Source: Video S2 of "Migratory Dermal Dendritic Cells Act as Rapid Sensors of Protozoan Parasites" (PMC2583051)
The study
The authors use intravital two-photon microscopy in the ear skin of living, anaesthetised mice to film skin dendritic cells in the epidermis and in the dermis, in resting skin and after challenges such as LPS or injected Leishmania major parasites.

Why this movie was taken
It is part of the basic description of skin dendritic cells in resting, non-inflamed skin, and gives a higher-magnification view of Langerhans cells, the dendritic cells of the epidermis. The mice are CD11c-YFP, so dendritic cells carry YFP throughout the cytoplasm (yellow); other skin cells are not labelled. Cell bodies and their branched processes (dendrites) are both visible. Single panel. Each frame is a maximum projection of a 21 µm stack, so depth is flattened. 30 frames, one every 30 s; the printed clock (hh:mm:ss) runs from 00:00:00 to 00:14:30. Scale bar 16 µm.

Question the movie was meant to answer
What do the cell bodies and the dendrites of epidermal Langerhans cells do over about 15 min in undisturbed skin?

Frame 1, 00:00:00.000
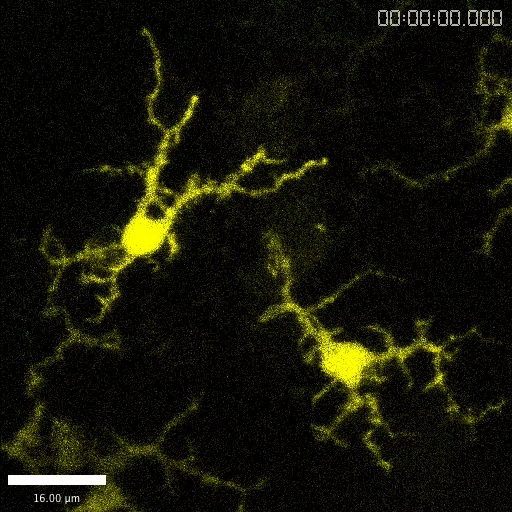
Langerhans cells form a sparse sentinel network in the epidermis, each holding a place among keratinocytes and threading dendrites between them. Here two complete cells, with bodies roughly 7–9 µm across and about 38 µm apart, send out branches that reach some 30 µm, and parts of neighbouring cells enter at the edges. Cytoplasmic YFP fills the thick soma most strongly and fades in thin processes, so brightness mostly reports cell volume in the projection. The dark spaces are not empty: unlabelled keratinocytes occupy them, and the angular, kinked dendrites probably follow the borders between these cells.

From other work, resting Langerhans cells are anchored to keratinocytes partly through E-cadherin, sample antigen with their dendrites, and leave for lymph nodes after activation. The movie asks whether, without a challenge, the bodies stay put, and whether the dendrites actively extend and retract to survey or hold a fixed territory.

At time zero both cells look like resting, resident cells: compact bodies, several primary dendrites pointing different ways, forked tips and short side spurs, without the rounded or elongated form expected of a migrating cell. The small loop beside the upper cell's body may be dendrites enclosing something unlabelled, or branches overlapping at different depths. One frame cannot show motility.

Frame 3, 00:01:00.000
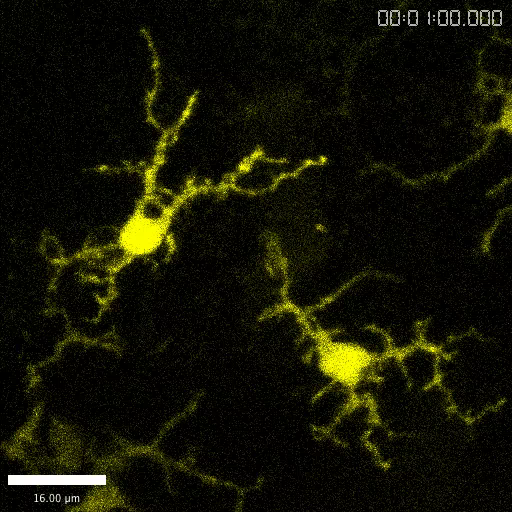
Over this first minute the Langerhans cells hold both their bodies and their dendritic trees in place, as expected of resident cells still anchored among keratinocytes. The two somata, their branches and the neighbouring cells shift together by about half a micrometre or less, which is the tissue moving slightly rather than any cell crawling. The forks, kinks and side spurs of both cells keep their positions, so no dendrite is sweeping through new territory on this timescale.

The free tips are equally steady: once the shared shift is discounted, both upward branches of the upper cell and its long dendrite end within about 0.2 µm of where they began. No actin-driven tip growth is therefore detectable in this minute. The small loop beside this cell's body persists, so it is a stable arrangement of dendrites, although the flattened depth still hides whether it encloses anything.

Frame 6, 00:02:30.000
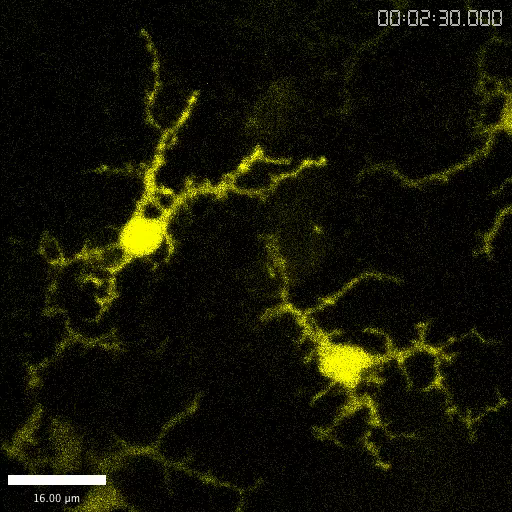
The Langerhans cells keep their bodies and main dendrites fixed, and the clearest remodelling is local, in the angle between the upper cell's two largest dendrites. A thin process already bridged these dendrites beyond the small loop, closing off a second dark gap about 2 µm wide. From about 2:00 this bridge becomes thicker and roughly half again as bright, so the second gap now stands out beside the first. Probably cytoplasm and actin are filling this existing side process, but a process shifting in depth could look the same in projection, and neither fusion nor uptake can be concluded. The loop region is therefore less static than I suggested.

The upper cell's upward branches keep their lengths to within about half a micrometre. Several thin processes of the lower cell and its neighbour look brighter along existing paths, more consistent with filling or a small focus change than with extension. So far, the resting cells hold their territory while adjusting only fine structures.

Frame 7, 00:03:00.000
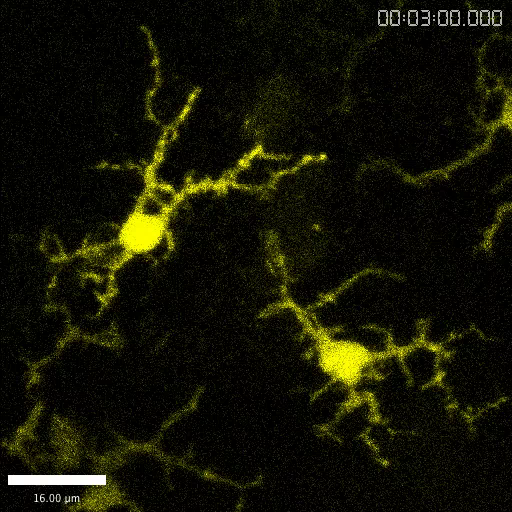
The Langerhans cells still hold their positions, and their only convincing remodelling remains fine. Both somata, the main forks and the neighbouring cells' dendrites move together by about half a micrometre, so the skin shifted slightly and no cell crawled.

Once this shift is discounted, the process bridging the upper cell's two main dendrites is as bright as it was 30 s ago and still spans to the second dendrite, with both small gaps open. Its persistence favours a real side process over noise, but contact or fusion cannot be judged.

A faint arch rises from the soma over this cell's leftward dendrite. It has been there since the first frame, so it is an existing thin fold or process rather than a new one. Further out, a faint fringe about 1–2 µm deep now projects from the long dendrite toward the lower cell, perhaps the start of a small lamellar protrusion. The main dendrite tips show no clear net extension or withdrawal, so there is still no evidence of active sweeping between keratinocytes.

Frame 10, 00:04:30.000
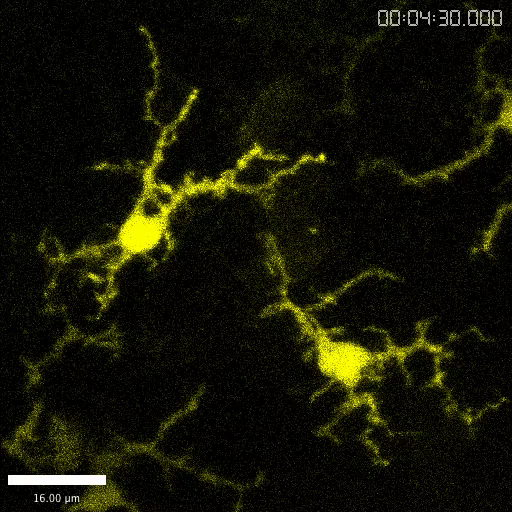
The upper Langerhans cell pushes a frayed fringe out from its long dendrite while both cells remain anchored. The fringe, on the side facing the lower cell, reaches about 3.5 µm by 4:30, part of the way across the space to that cell's nearest dendrite. It is broad, dim and ragged, which suggests a thin actin-driven lamella or cluster of filopodia, although only cytoplasm is labelled here. The two cells do not touch. Both bodies and main forks stay in place, and the tissue shifts by only about 0.2 µm.

Beside the upper cell's body, the bridging process continues to thicken and brighten, especially at its outer end, and both small gaps stay open. It is probably still filling with cytoplasm.

The faint arch above the leftward dendrite fades, leaving a short stub at the soma, so this fold has flattened or moved out of view. A short spur below that dendrite becomes brighter and more compact from 3:30 onward, perhaps through local shortening or cytoplasm gathering there. Remodelling is therefore confined to fine side processes, while the main tree holds its territory between keratinocytes.

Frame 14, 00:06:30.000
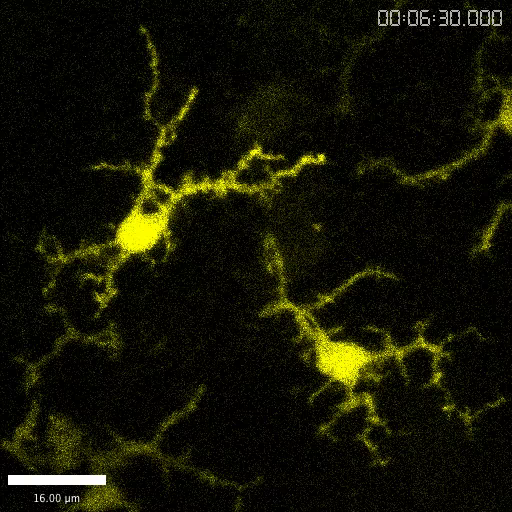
Both Langerhans cells keep their bodies, main forks and long dendrite tips in place over these two minutes, so they remain anchored residents that are not sweeping the epidermis. Remodelling is still limited to fine processes.

Beside the upper cell's body, the thick, blunt bridge thins from about 5:30 and becomes a narrow strut spanning the two main dendrites, with both gaps still open. The gaps are not filling in. The cell has probably redistributed cytoplasm or cortical actin along this side process, although overlap at different depths could still mimic a bridge.

The spur below the leftward dendrite also loses its compact shape and becomes a thin, curved process by 6:30. This corrects my suggestion of lasting shortening: it appears to flex or reshape reversibly. Such local adjustments might probe nearby keratinocyte surfaces, but the movie shows no antigen uptake. The gap between the two cells' facing dendrites also persists.

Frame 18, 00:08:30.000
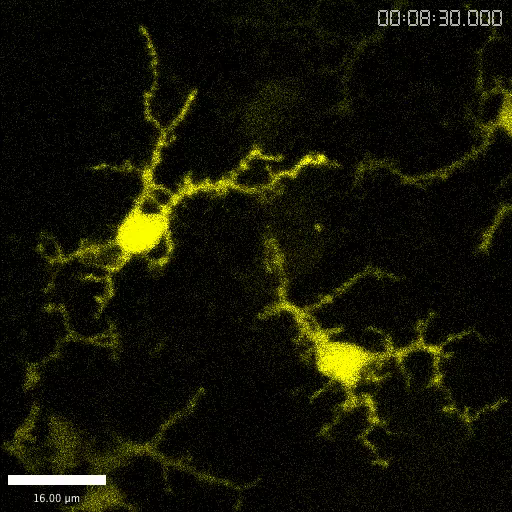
The upper Langerhans cell is remodelling a side process right against its body, while both cells otherwise stay anchored. A faint, frayed spur on the lower flank of the soma becomes a distinct curved process by about 7:30. By 8:30 it is a thicker hook, roughly 5 µm long with a blunt end, curling under the body around a small dark space. Because it builds over several frames while the soma and forks stay put, local actin-driven protrusion and cytoplasmic filling are likely. Nothing shows that the hook captures material.

Distal tips now take part too. The same cell's long dendrite sends out a slender tip from about 7:30, some 2 µm long by 8:30. The neighbour's facing dendrite bends and lengthens by about 1 µm; the two do not visibly touch. A stubby branch of the lower cell also lengthens by about 1.5 µm around 8:30. The fringe on the upper cell's long dendrite is still looped and ragged at 7:30–8:00, then shrinks. These tips change at separate places on three cells, so protrusion seems to be controlled locally within each dendrite.

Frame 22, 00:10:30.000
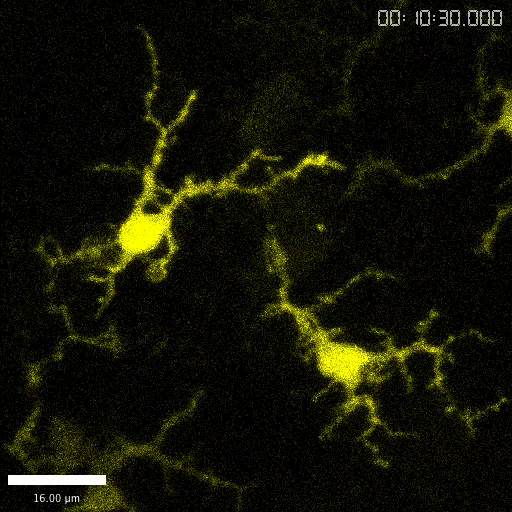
The neighbouring Langerhans cell is now extending a dendrite, while the upper cell reshapes the hook beneath its body. The neighbour's facing dendrite turns beside the upper cell's long dendrite and advances about 2.5 µm in these two minutes, more than 1 µm per minute. The advance is stepwise and in one direction, which favours real growth, probably actin-driven, over a change in depth. It passes the upper cell's tip without visible contact, and that tip lengthens only slightly more.

At the end of the hook, the blunt tip swells into a rounded knob by 9:30 and persists, about 3 µm across and slightly dimmer in its centre by 10:30. Actin-driven ruffling or cupping could produce this shape, as could a curled process seen end-on. A dim centre might be a vacuole or enclosed unlabelled material, but uptake is not shown.

A thin side process on the lower cell's downward dendrites brightens along a path it already occupied, so it is filling or coming into focus rather than growing. The lower cell's stubby branch keeps the roughly 2 µm it has gained. All bodies in view and their main forks remain anchored, so protrusion occurs without migration.

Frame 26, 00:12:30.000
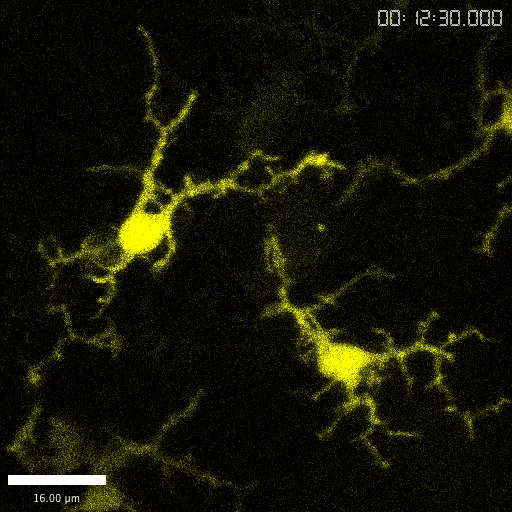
The upper Langerhans cell dismantles the knob at the end of its hook while keeping the hook itself. At 11:00 the knob is still rounded with a dimmer centre. It shrinks by 11:30, and by 12:00 only a narrow, blunt tip remains, which is finer still at 12:30. A swelling that lasts only a few minutes fits an actin ruffle or cup forming and collapsing, possibly drinking in fluid. However, no vacuole is seen travelling to the soma, and a curled tip straightening or turning in depth would look similar. This weakens my suggestion that the dim centre was a vacuole or enclosed material.

This cell's long dendrite adds nearly another micrometre by 11:30–12:00, reaching almost 4 µm beyond its original end, and has begun to draw back by 12:30. The neighbour's facing dendrite meanwhile advances about 2 µm more, tapering past the upper cell's tip toward a small, isolated bright spot. One tip is turning back while the other keeps going, so they are not responding as a pair. The lower cell's thin side process brightens further along its fixed path. All bodies in view and their main forks stay anchored.

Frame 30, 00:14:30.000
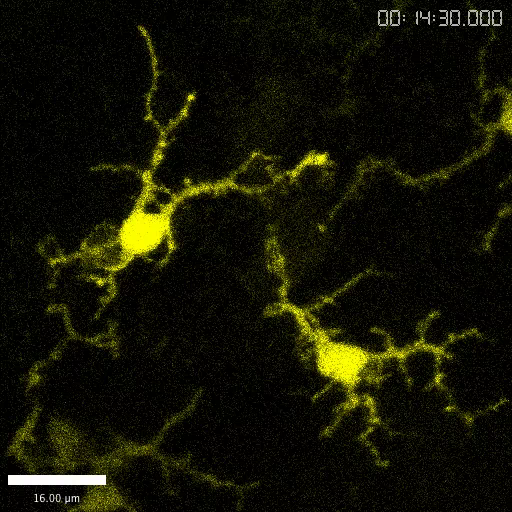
The upper Langerhans cell withdraws a tip while its neighbour keeps extending one. The upper cell's long dendrite loses its slender tip between 12:30 and 13:30, pulling back about 2 µm to a blunt, bright end near its original length. Nearby branches stay visible, so local retraction through actin disassembly is more likely than a general focus change. The neighbour's facing dendrite advances some 2–3 µm more, until its tip lies about 2 µm from the centre of the isolated bright spot. The steady approach favours growth over filling of a hidden process. Whether the spot is a cell fragment or another process, and whether the dendrite is drawn to it, is unknown.

The hook beneath the upper soma thins and shortens, and a dim veil fills the angle above the leftward dendrite, forming a dome. The lower cell's thin side process fades but can still be traced, so it has not clearly retracted.

Over 14.5 minutes, the cell bodies and main trees stay anchored while individual tips extend, reshape and retract independently. This is compatible with local probing, but shows neither migration nor antigen uptake.

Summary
Langerhans cells watch the epidermis from fixed positions, threading dendrites between unlabelled keratinocytes, to which resting cells are known to adhere partly through E-cadherin (PMC5799717). From 0:00 to 14:30 both complete cells kept their bodies and main forks in place, apart from small shared tissue shifts. Change was confined to tips and fine processes. Beside the upper soma, a side process bridging two dendrites thickened from 2:00 and thinned after 5:30, leaving two gaps open. From about 2:30 the upper cell's long dendrite pushed out a frayed fringe about 3.5 µm deep, which shrank after 8:00. A spur under this soma, present at 0:00, became a hook by 8:30; its tip swelled into a knob by 9:30, which collapsed by 12:00. The long dendrite grew a slender tip from 7:30 to almost 4 µm and lost it by 13:30. The largest change was in a neighbour: its facing dendrite advanced about 7 µm from 7:30 to 14:30, close to 1 µm per minute. Local actin turnover probably drives these changes, although only cytoplasm is labelled and movement in depth could mimic the faintest.

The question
The movie answers this clearly for the cell bodies and largely for the dendrites. The bodies do not migrate: the 0:00, 6:30 and 14:30 frames show the same positions and main trees, and the bodies of other resting Langerhans cells in the companion lower-magnification movie also stay put. The dendrites hold the main territory, but individual tips extend and retract independently of one another, most by a few micrometres and one by about 7 µm, best shown at 8:30, 12:00 and 14:30. A few fine branches also shorten slowly, such as a thin descending branch of the upper cell, which loses about 2 µm after 5:00. Two complete cells over 14.5 minutes cannot establish how common this is, exclude slower remodelling, or show antigen sampling.

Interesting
1. The neighbour's dendrite grows toward a small bright spot present since 0:00 and ends about 2 µm from it. In zebrafish skin, Langerhans cells usually take up debris after touching it with a single long dendrite (PMC12516128), so attraction to a fragment is possible, but the course may be chance or set by keratinocyte borders. Confidence is high for the advance, low for targeting. Longer filming and labelled borders would test it.

2. Cytoplasm seems to move within the upper cell. Its soma outline widens by about 12% between 5:30 and 8:30, while its long dendrite's shaft thins from about 3 to 2 µm between 6:00 and 14:30 as the tip of that dendrite brightens; comparable parts of the lower cell do not thin or widen. The dim veil above the leftward dendrite is a faint arch at 0:00, fades by about 5:00 and refills late. Confidence is moderate for the changes, low for the cause. Membrane and F-actin reporters would test it.

3. The lower cell's thin side process brightens and fades repeatedly on one fixed path, strongest near 3:30–4:30 and 12:00–12:30 and faintest near 8:30. It first looked like growth and retraction, but it is more likely one persistent process filling and emptying, or drifting in depth. Confidence is moderate. Membrane labelling and unprojected stacks would decide.

